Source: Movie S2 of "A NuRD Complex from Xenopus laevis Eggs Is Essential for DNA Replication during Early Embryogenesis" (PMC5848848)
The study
The authors study how DNA replication is controlled in eggs and early embryos of the frog Xenopus laevis, around the mid-blastula transition. They look at NuRD, a chromatin remodeling and histone deacetylase complex, and at small non-coding Y RNAs, using cell-free replication assays and injected embryos.

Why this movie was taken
It tests interference with the NuRD subunit MBD3 and with Y3 RNA, alone and together, in living embryos. Embryos were injected into the animal pole at the 1-cell stage with antibody (5 ng IgG per embryo) and antisense morpholino (MO, 40 ng per embryo). Columns, left to right: anti-GFP + control MO (control); anti-GFP + Y3 MO; anti-MBD3 + control MO; anti-MBD3 + Y3 MO. The three rows are replicates. Whole embryos were imaged in colour on a dissecting microscope; no fluorescent marker is described. One image every 3 min, 300 frames, 15 h in total, shown at 10 frames per second. The file opens with a title card. No clock or scale bar is seen in the frames supplied.

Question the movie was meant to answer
How do embryos in each of the four groups develop over these hours, and do the groups differ, in what way and when?

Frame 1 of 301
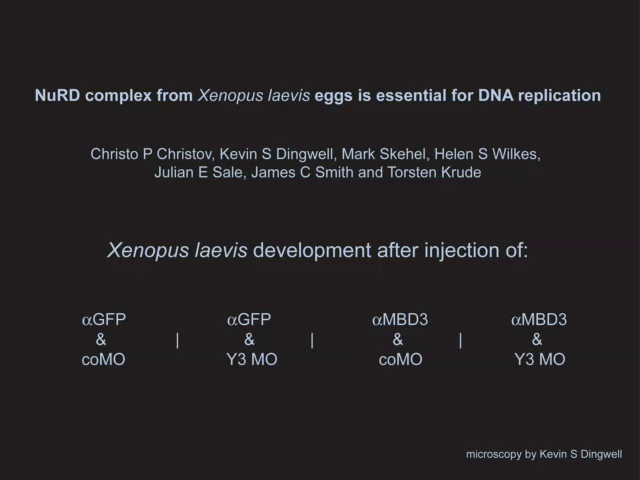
The system is the early *Xenopus laevis* embryo, a very large cell stocked by the mother with histones, replication factors and cyclins. From other work, after a long first cycle it divides about every 30 min, alternating S phase and mitosis with almost no gap phases, little transcription and weak checkpoints. Around the twelfth division, at the mid-blastula transition (MBT), cycles lengthen and lose synchrony, zygotic transcription rises strongly, and gastrulation follows a few hours later. Y RNAs are reported to become necessary for replication only around this transition; before it, eggs replicate without them.

The experiment probes whether NuRD, which remodels and deacetylates chromatin, supports replication in the early embryo, using antibody against its subunit MBD3, and whether Y3 RNA acts with it or separately. A need before the MBT might disturb cleavage itself, although early embryos can keep cleaving for a time with unreplicated DNA; a need that begins at the MBT should spare cleavage and show up later. Anti-GFP and control morpholino control for injected protein and oligonucleotide.

No embryo is visible yet: the title card only names the four treatments and states the authors' conclusion, so developmental state and group differences remain to be seen.

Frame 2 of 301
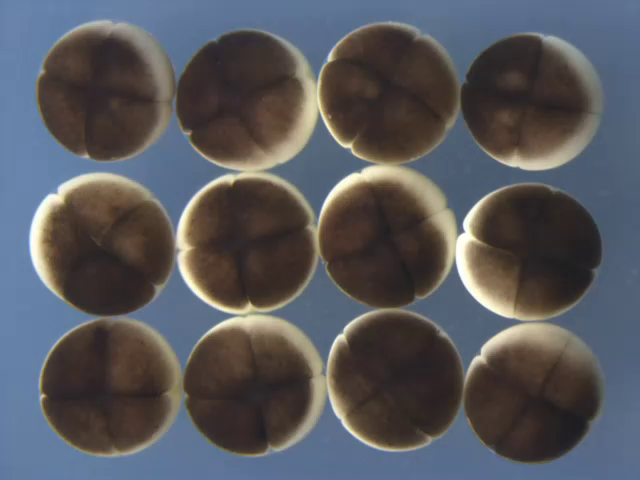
The embryos in all four groups have completed the first two cleavages or are finishing the second. Each shows four large blastomeres separated by two roughly perpendicular furrows meeting near the pigmented animal pole. Where an embryo tilts to expose its pale, yolky vegetal side, no clear furrow runs around its circumference, so the third, latitudinal cleavage has probably not begun. From other work, this is about 2 h after fertilization, well before the MBT.

The cell-cycle oscillator, spindles and cytokinetic machinery have therefore worked through two divisions despite anti-MBD3, Y3 MO or both. Because the reagents entered at the 1-cell stage, all four blastomeres have probably inherited some. Small differences in furrow angle and blastomere size occur in controls too, so no group effect is evident. This fits a later requirement, but does not show that DNA replicated normally, since cleavage can continue without it; incomplete early inhibition is also possible.

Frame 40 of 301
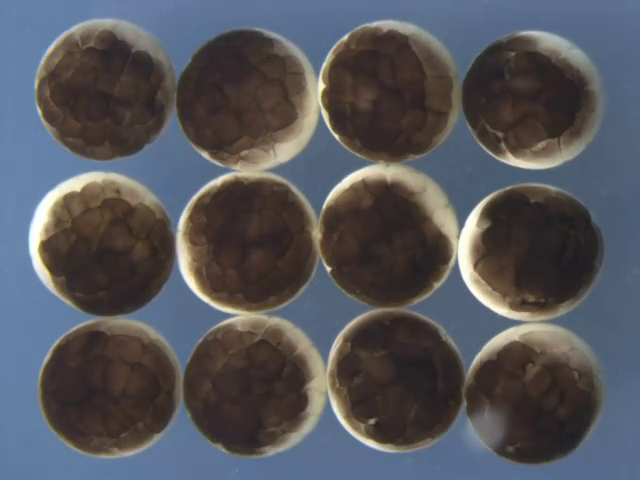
The embryos are in rapid reductive cleavage: they partition the egg's cytoplasm into ever smaller blastomeres without growing. In about 1.9 h, four large cells become the many-celled animal caps of an early blastula, roughly three to four further rounds. The third cleavage first sets four smaller pigmented animal blastomeres apart from the yolky vegetal ones; later furrows subdivide the animal half. Cycles of about half an hour fit the maternal oscillator known from other work, and the embryos are still well before the MBT.

All four groups keep dividing, so none of the treatments blocks this phase. Some double-treated embryos reach the 16-cell stage late, but so does one control, so the lag is not clearly due to treatment. Pale, irregular patches appear along furrows mainly in the double-treated embryos, and in one anti-MBD3 embryo. They may be exposed unpigmented membrane, leaked yolk or injection damage, and it is too early to tie them to replication.

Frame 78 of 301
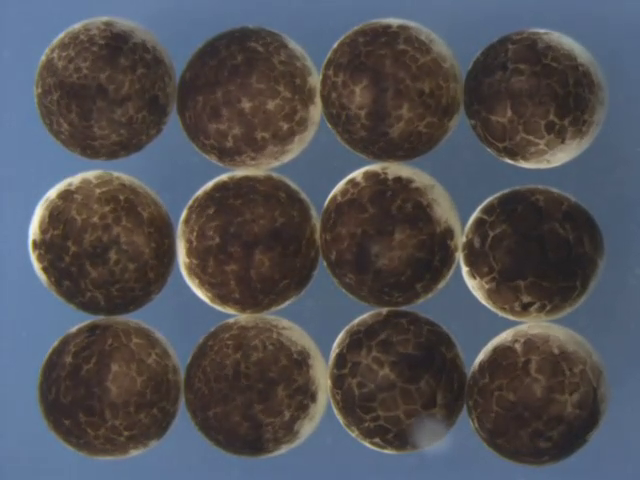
The embryos continue reductive cleavage, and the controls now have the finer-celled animal caps of a mid-blastula. The surface of the top control changes in bursts about every 28 min, and counting these from the third cleavage puts it near its tenth, about two short of the MBT. Y3 MO embryos look similar and most keep the same rhythm, so losing Y3 alone causes no obvious delay so far, in line with a requirement that begins at the MBT.

A group difference is now emerging. Double-treated embryos, clearest in two replicates, carry larger, fewer animal cells, as if one or two divisions behind. One anti-MBD3 embryo is also coarse, while the other two are closer to control. The affected embryos still subdivided over these 1.9 h, so cleavage is slowed or partly failing rather than blocked. Interference with MBD3 may impair replication or chromosome segregation before the MBT, but injection toxicity could also enlarge cells, and DNA is not visible.

Pale borders now outline cells in every group, probably unpigmented new membrane added at furrows, so pale borders alone do not indicate damage, as I had left open earlier.

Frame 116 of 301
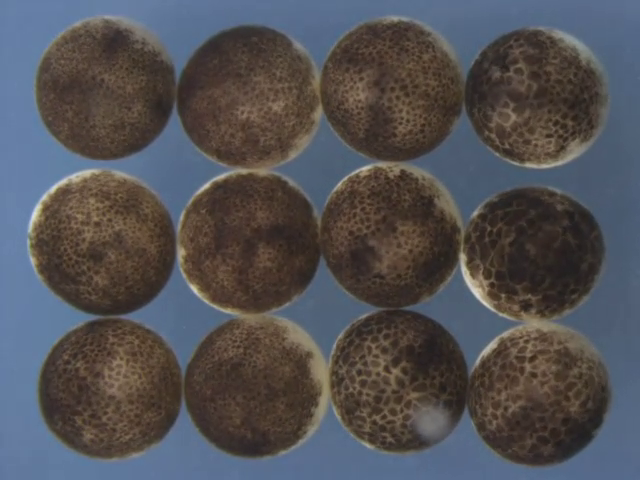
The control embryos have passed from coarse cleavage into a fine-grained late-blastula cap, after roughly two to three more divisions in 1.9 h. The top control's bursts of surface change, still about 28 min apart, put its twelfth cleavage nearly an hour ago, so the controls have probably just passed the MBT. Y3 MO caps are just as fine, and at least one keeps almost exactly the same rhythm, so losing Y3 alone still causes no visible delay.

All three double-treated embryos now have clearly coarser caps, as does one anti-MBD3 embryo; the other two anti-MBD3 embryos lie close to the coarser controls. The affected cells keep dividing but do not catch up, consistent with slower cycles or some failed divisions. Large and small cells coexist within the top double-treated embryo, perhaps because the reagents spread unevenly.

In other work, MBT timing follows the ratio of DNA to cytoplasm, so these larger cells may reach it late. The lag fits impaired replication before the MBT, with variable MBD3 inhibition, but toxicity and failed cytokinesis remain possible.

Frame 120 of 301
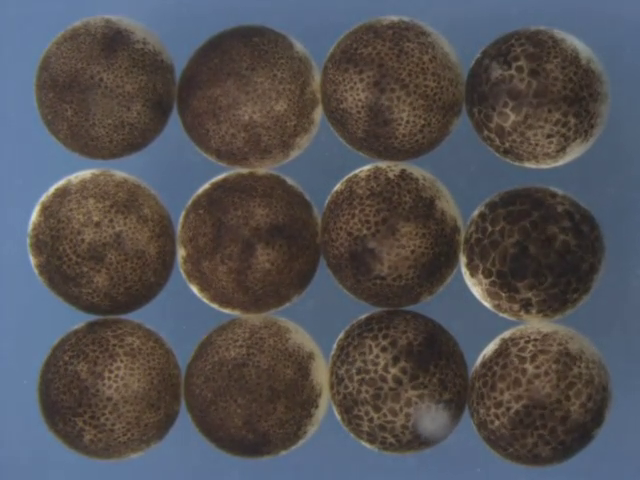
The affected embryos are still active at their surface, so their large animal cells have not simply arrested. Over these 12 min, cells of the middle double-treated embryo change from flat outlines with faint borders to more rounded, separate-looking profiles. Pale borders also become more distinct in the bottom double-treated embryo, and pigment patches shift shape in the coarse anti-MBD3 embryo. The change builds gradually and involves many neighbouring cells. It probably reflects cortical tension and pigment rearranging with the cell cycle, since in other work blastomeres round and relax as they divide. Some may be cleaving, but I cannot follow clear mother-to-daughter divisions. Weakening adhesion could also round the cells.

Control and Y3 MO caps stay fine, with at most slight further subdivision, as expected over less than half an early cycle. The group ranking is unchanged. Surface activity does not show that DNA is replicating, because the cytoplasmic oscillator can drive cortical cycles without it.

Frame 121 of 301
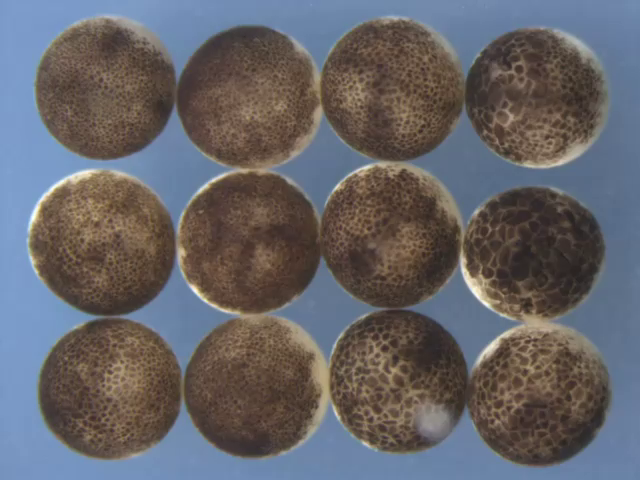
The embryos did not visibly advance over these 3 min, about a tenth of an early cleavage cycle and a still smaller share of the longer cycles known from other work after the MBT. Animal cells in the middle control keep their size and arrangement, with no clear new furrows, and the coarse double-treated and anti-MBD3 caps keep their large cells. Borders look crisper in every group at once, along with the background, so this is an imaging change rather than a shared burst of division or a loss of adhesion.

The group ranking therefore stands: Y3 MO caps are as fine as controls, all double-treated caps are coarser, and anti-MBD3 embryos vary. Such a short interval cannot separate slow cycles from arrest in the affected cells. It also makes border sharpness alone weak evidence for the cortical activity I described at frame 120; the changes in cell outline and pigment there carry more weight.

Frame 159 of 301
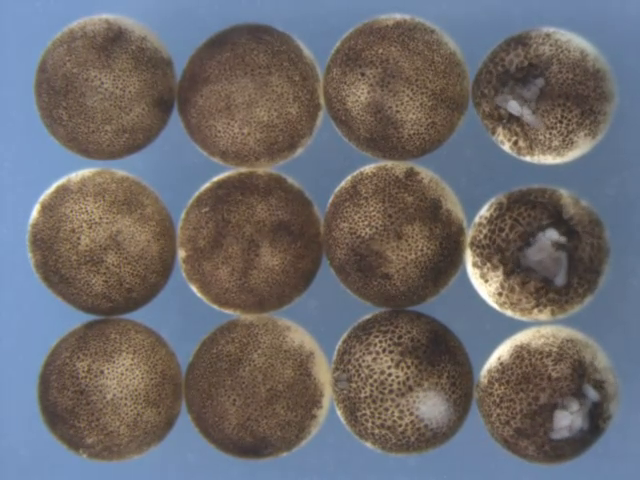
The double-treated embryos are now losing the integrity of their animal caps, while controls and Y3 MO embryos keep intact, slightly finer caps. In all three double-treated embryos, the surface darkens and crumples locally, then opens and exposes pale masses: first in the bottom embryo, about an hour before now, then in the middle and top ones over the next half hour. The openings and exposed material mostly enlarge afterwards. The darkening probably reflects contracting or collapsing pigmented cortex; the pale masses are probably dying or dissociated cells, or yolky cytoplasm. This strengthens the weakened-adhesion reading from frame 120.

Cells away from the lesions become smaller, so the earlier lag was not complete arrest. In other work, embryos given hydroxyurea or DNA damage before the MBT later dissociate into apoptotic cells, and dissociation in other injected embryos began where the injection was made (PMC2733083). That could explain this delayed failure at the animal pole, but lysis or injection toxicity remains possible.

The coarse anti-MBD3 embryo also subdivides without rupturing comparably: a small dark pucker at one edge gives way to a pair of pale, cell-like bodies that do not spread. Adding Y3 MO therefore coincides with a worse outcome than anti-MBD3 alone.

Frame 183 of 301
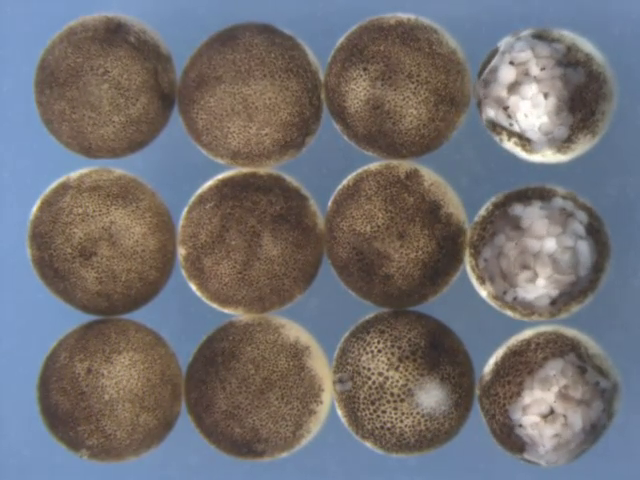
The double-treated embryos are disintegrating: within 72 min their animal caps give way to heaps of pale, rounded cells, leaving pigmented tissue mainly around the edges or to one side. The middle and bottom lesions expand steadily, while the top one changes little for about half an hour, then spreads quickly. The pale material now resolves into many separate cell bodies, so I correct my earlier alternative of leaked yolky cytoplasm: it is mostly cells. They are probably dissociated deep cells and swollen, dying animal cells; dark specks among them may be leftover pigment. Tension in the torn surface layer could help pull the opening wider.

The timing, around expected gastrulation, fits the post-MBT apoptosis known from other work, but primary loss of adhesion or lysis could look the same.

Control and Y3 MO caps remain intact and fine. All anti-MBD3 embryos also remain intact, although the coarse one advances little and its pigmented cells look more separated, so it may be failing too.

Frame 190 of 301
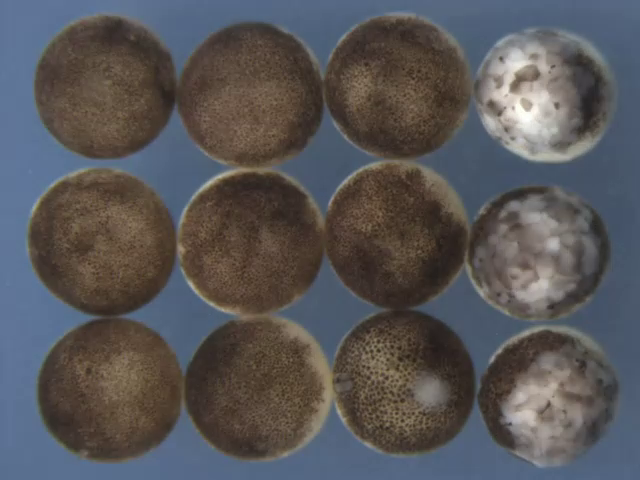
The double-treated embryos keep collapsing over these 21 min, and their remaining pigmented surface gives way to loose pale cells. In the top embryo, the pale mass takes over most of the remaining pigmented margin on one side, while brown, angular patches appear among the pale cells within about 12 min and then mostly persist. These are probably remnants of torn pigmented cells or cortex, though deeper tissue showing through gaps is possible. In the middle embryo the pale mass spreads closer to the rim. Outlines between pale cells soften in all three, which may mean swelling and lysis after dissociation, but focus could contribute.

The embryos stay nearly round despite losing their epithelium, so the vitelline envelope, if still present, is probably holding the loose cells together.

Control, Y3 MO and the two finer anti-MBD3 embryos remain intact; their darkening is shared with the background. The coarse anti-MBD3 embryo keeps its large cells, and the pair of pale bodies at its edge does not spread, so it has not followed the double-treated group into rupture.

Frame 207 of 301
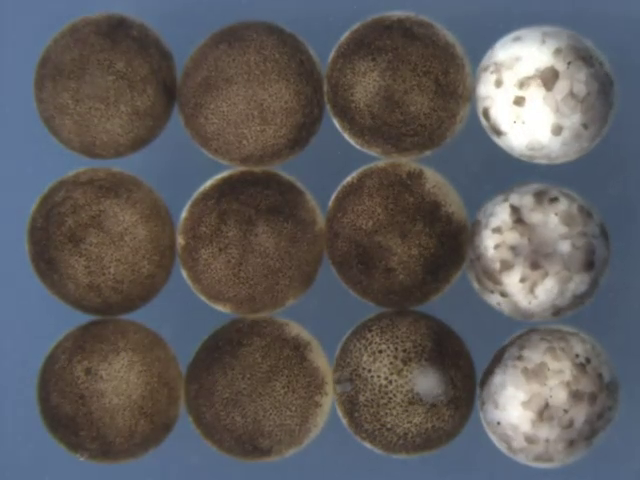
The double-treated embryos finish losing their organised animal surface: over 51 min the last pigmented margins break up, leaving balls of pale cells with scattered brown ones. The top embryo's dark margin fades mostly within the first half hour, the middle one's rim pales over a similar time, and the bottom one's larger pigmented area gives way more gradually. Brown patches now occur in all three; many are cell-sized, and one in the top embryo rounds up and shifts against its neighbours, which favours loose pigmented cells over the deeper tissue I left open at frame 190.

The bottom embryo also fills out from an uneven to a nearly circular outline, probably as swelling cells press against the vitelline envelope. Dying cells may be losing cortical pigment as they lyse, or pale cells may be covering them.

Control, Y3 MO and all anti-MBD3 embryos stay intact with little visible change. The coarse anti-MBD3 embryo still has large cells, so slowed development alone has not caused rupture so far. Gastrulation movements would be hard to judge from this animal view.

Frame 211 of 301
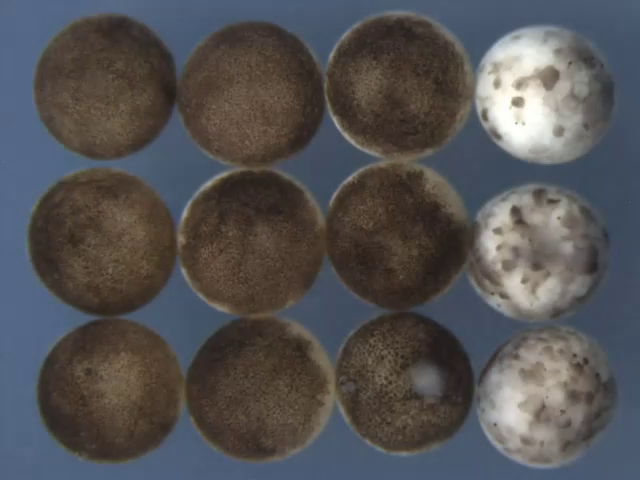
The coarse anti-MBD3 embryo, stable through the first half of these 12 min, changes abruptly in the last 6: a thin dark slit appears in its animal surface, and the embryo shrinks. Its outline loses about 4% of its radius, mostly in the last 3 min, and becomes less round; pigmented cell profiles pack closer together, and an already dark flank darkens further along the slit. The neighbouring double-treated embryo shifts toward it, so the shrinkage is real and not a result of the changing light. This is too sudden for cell division. Cytoplasm hardly compresses, so fluid escaping from the blastocoel or beneath the envelope through a starting tear is the simplest explanation; actomyosin contraction of the pigmented cortex may drive or follow it. Local darkening also preceded rupture in the double-treated embryos, so this embryo may be starting the same failure late. My view at frame 207 that slow development alone had not led to rupture may therefore soon need revision.

The double-treated remnants otherwise rearrange only slightly. Control, Y3 MO and the other anti-MBD3 embryos remain intact and essentially unchanged.

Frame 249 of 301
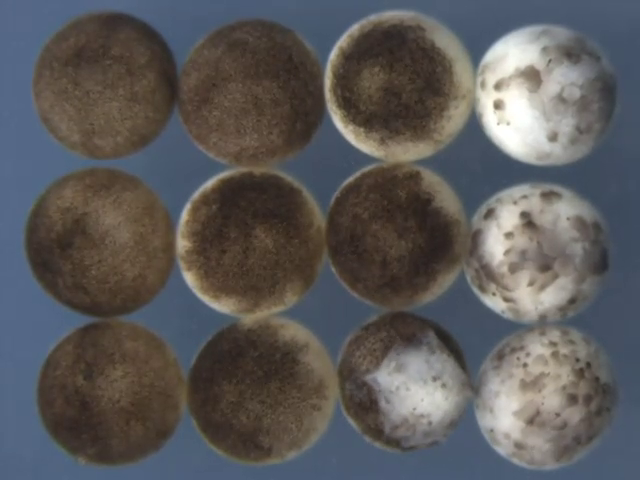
The coarse anti-MBD3 embryo now ruptures, confirming that the shrinkage at frame 211 came before failure and overturning my frame 207 view that its slow development was spared rupture. The slit persists, pale cells emerge beside it within about 40 min, and the hole then enlarges most sharply within about 20 to 30 min. Its pointed, taut edges suggest that surface tension pulls the tear open as adhesion fails. It opens about 4 h after the double-treated embryos, so anti-MBD3 alone can cause this, but later and in one of three.

In the other anti-MBD3 embryos and one or two Y3 MO embryos, the pigmented cap gradually retreats as paler margins widen. The top anti-MBD3 embryo leads, with pale margin rising from almost none to about a fifth of its visible disc; the Y3 MO margins are still only a few per cent. A nearly complete pale ring, clearest in the top anti-MBD3 and middle Y3 MO embryos, argues against simple rolling. Control caps stay broad, as epiboly would maintain them, so the retreat probably reflects failing gastrulation. This first visible Y3 MO difference fits a late requirement, though apoptosis and replication remain unseen. Double-treated remnants only rearrange.

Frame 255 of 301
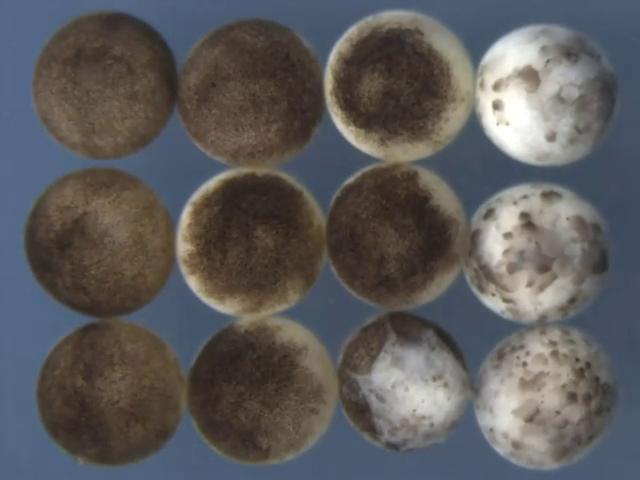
The ruptured anti-MBD3 embryo keeps tearing open: its pigmented surface layer pulls back steadily over these 18 min, with no sudden jump like the contraction at frame 211. The opening extends into the pigmented side until a pale cleft nearly separates the remaining sheet into two flaps. The flaps keep sharp, angular edges, and pale strands bridge the gap between them. This suggests the remaining cells still hold together and carry tension, so the sheet recoils as a unit while its weakest junctions give way. Death of cells at the tear edge could widen it too.

In the top anti-MBD3 embryo the pigmented cap shrinks slightly further from its pale ring, so the retreat is slow and continuing. Its ragged, speckled margin leaves open whether the sheet is contracting or marginal cells are losing pigment. Any widening in the middle Y3 MO embryo is marginal. Controls stay broadly pigmented, and the double-treated remnants hardly move, probably because little living, contractile tissue is left.

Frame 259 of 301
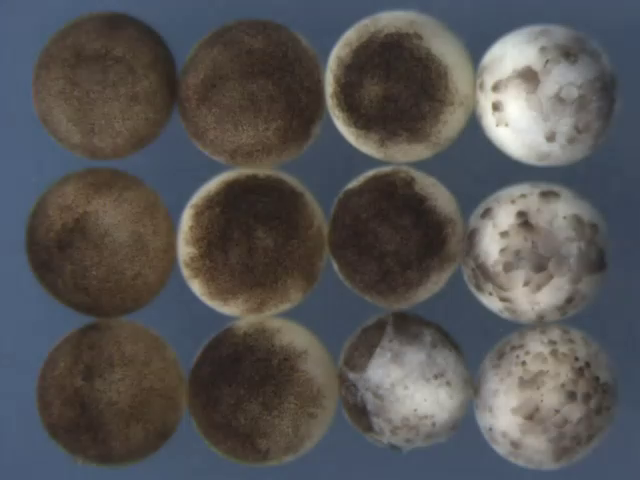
The middle anti-MBD3 embryo, intact until now, shrinks abruptly within the first 3 of these 12 min and then stays shrunken. Its outline loses about 5% of its radius and becomes less round, its cap darkens and loses its fine brown speckling, and pale tissue shows more along its lower flank. The whole field dims too, but neighbouring caps keep their speckling and outline, so dimming alone does not explain it. The embryo does not rebound, and cytoplasm hardly compresses, so collapse of the blastocoel, or loss of the fluid around the embryo, is the likeliest reading; sudden actomyosin shortening that packs pigment together could drive or accompany it. The speed resembles the coarse embryo's shrinkage at frame 211, which preceded rupture, so this embryo may fail next, but no opening is visible.

The ruptured anti-MBD3 embryo keeps opening gradually, and its smaller pigmented flap recedes and pales, probably through recoil and cell loss. Control and Y3 MO embryos remain intact, and the double-treated remnants hardly change.

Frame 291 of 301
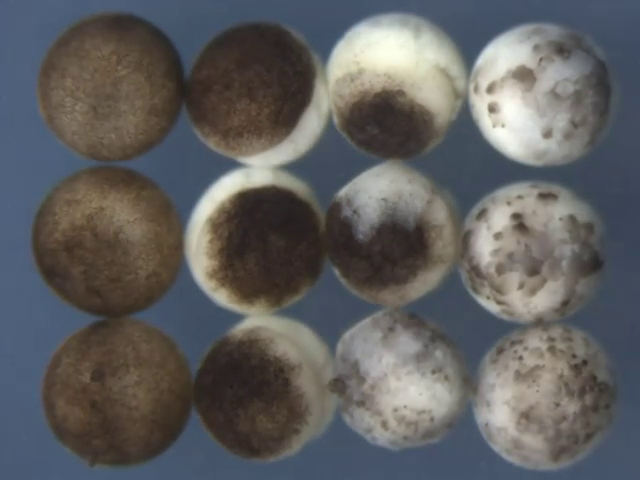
The anti-MBD3 group is now failing more widely, and the middle embryo ruptures as its shrinkage at frame 259 suggested. Its cap holds for about an hour, then a small pale hole opens within the pigmented sheet and spreads over the next half hour. Tension on a sheet with weakened or dying cells probably drives this. Two of three anti-MBD3 embryos have now ruptured, replacing my count at frame 249; the bottom one loses its last large pigmented flaps. The top embryo's cap shrinks further and also rolls to one side, carrying its surface marks along and bringing yolky cells into view, with a short groove that may be a stalled blastopore lip.

All three Y3 MO embryos now show pale crescents or rings. These widen mainly over the middle of this interval, then slow in the last half hour, ending at roughly 15 to 30% of the visible disc. The top one gains a sharp pigment-yolk boundary, perhaps a displaced blastopore lip or a retracting ectodermal edge. These embryos stay intact, so failed or delayed gastrulation is likelier than disintegration. Controls keep broad pigmented coverage, consistent with epiboly, while the double-treated remnants barely change.

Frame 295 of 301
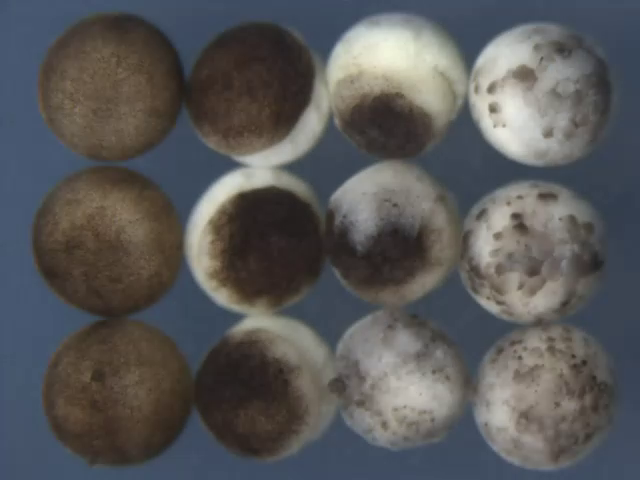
The middle anti-MBD3 embryo keeps losing its pigmented sheet. Over these 12 min the pale area advances a little in nearly every 3-min step, without a sudden jump, pushing deeper into the cap and nearly isolating a dark strip at one side. A darker tongue between the pale lobes thins and breaks into specks at its far end. Its boundary looks soft and streaked, unlike the sharp, angular flaps of the bottom embryo at frame 255. Here, failure may therefore involve pale cells or released contents spreading over the pigmented layer, and pigmented cells dying or dispersing, more than elastic recoil of an intact sheet. Pale haze lying above the surface could also soften the edge.

The top anti-MBD3 cap stays compact, with only slight loosening at its upper margin. The Y3 MO embryos stay intact, and their pale crescents and rings do not measurably widen, as expected for a slow change over so short a time. Controls and double-treated remnants are unchanged apart from dimming shared with the background.

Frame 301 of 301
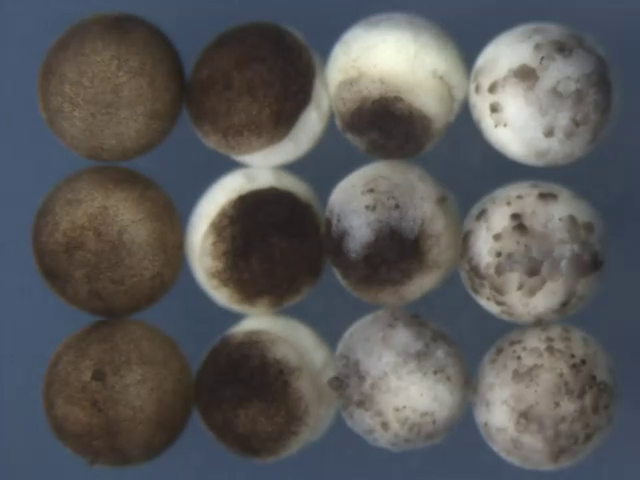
The middle anti-MBD3 embryo is still losing its pigmented sheet at the end of the movie. Over these 18 min the pale area creeps further into the cap, and the tongue between the pale lobes shortens. Within the already pale region, faint streaks give way step by step to compact brown specks. These are probably pigmented cells or cortical fragments rounding up as they detach, as in the double-treated remnants, so this embryo is converging on the same end state hours later. The other anti-MBD3 embryos and the Y3 MO crescents and rings hardly change, and controls stay intact.

The groups thus end in order of severity: intact controls, Y3 MO embryos with retreated caps, anti-MBD3 embryos with two of three ruptured, and double-treated embryos all disintegrated early. Worse failure together fits MBD3 and Y3 supporting development in partly separate ways, but the double group's lag began before the MBT, and replication and apoptosis were never seen directly.

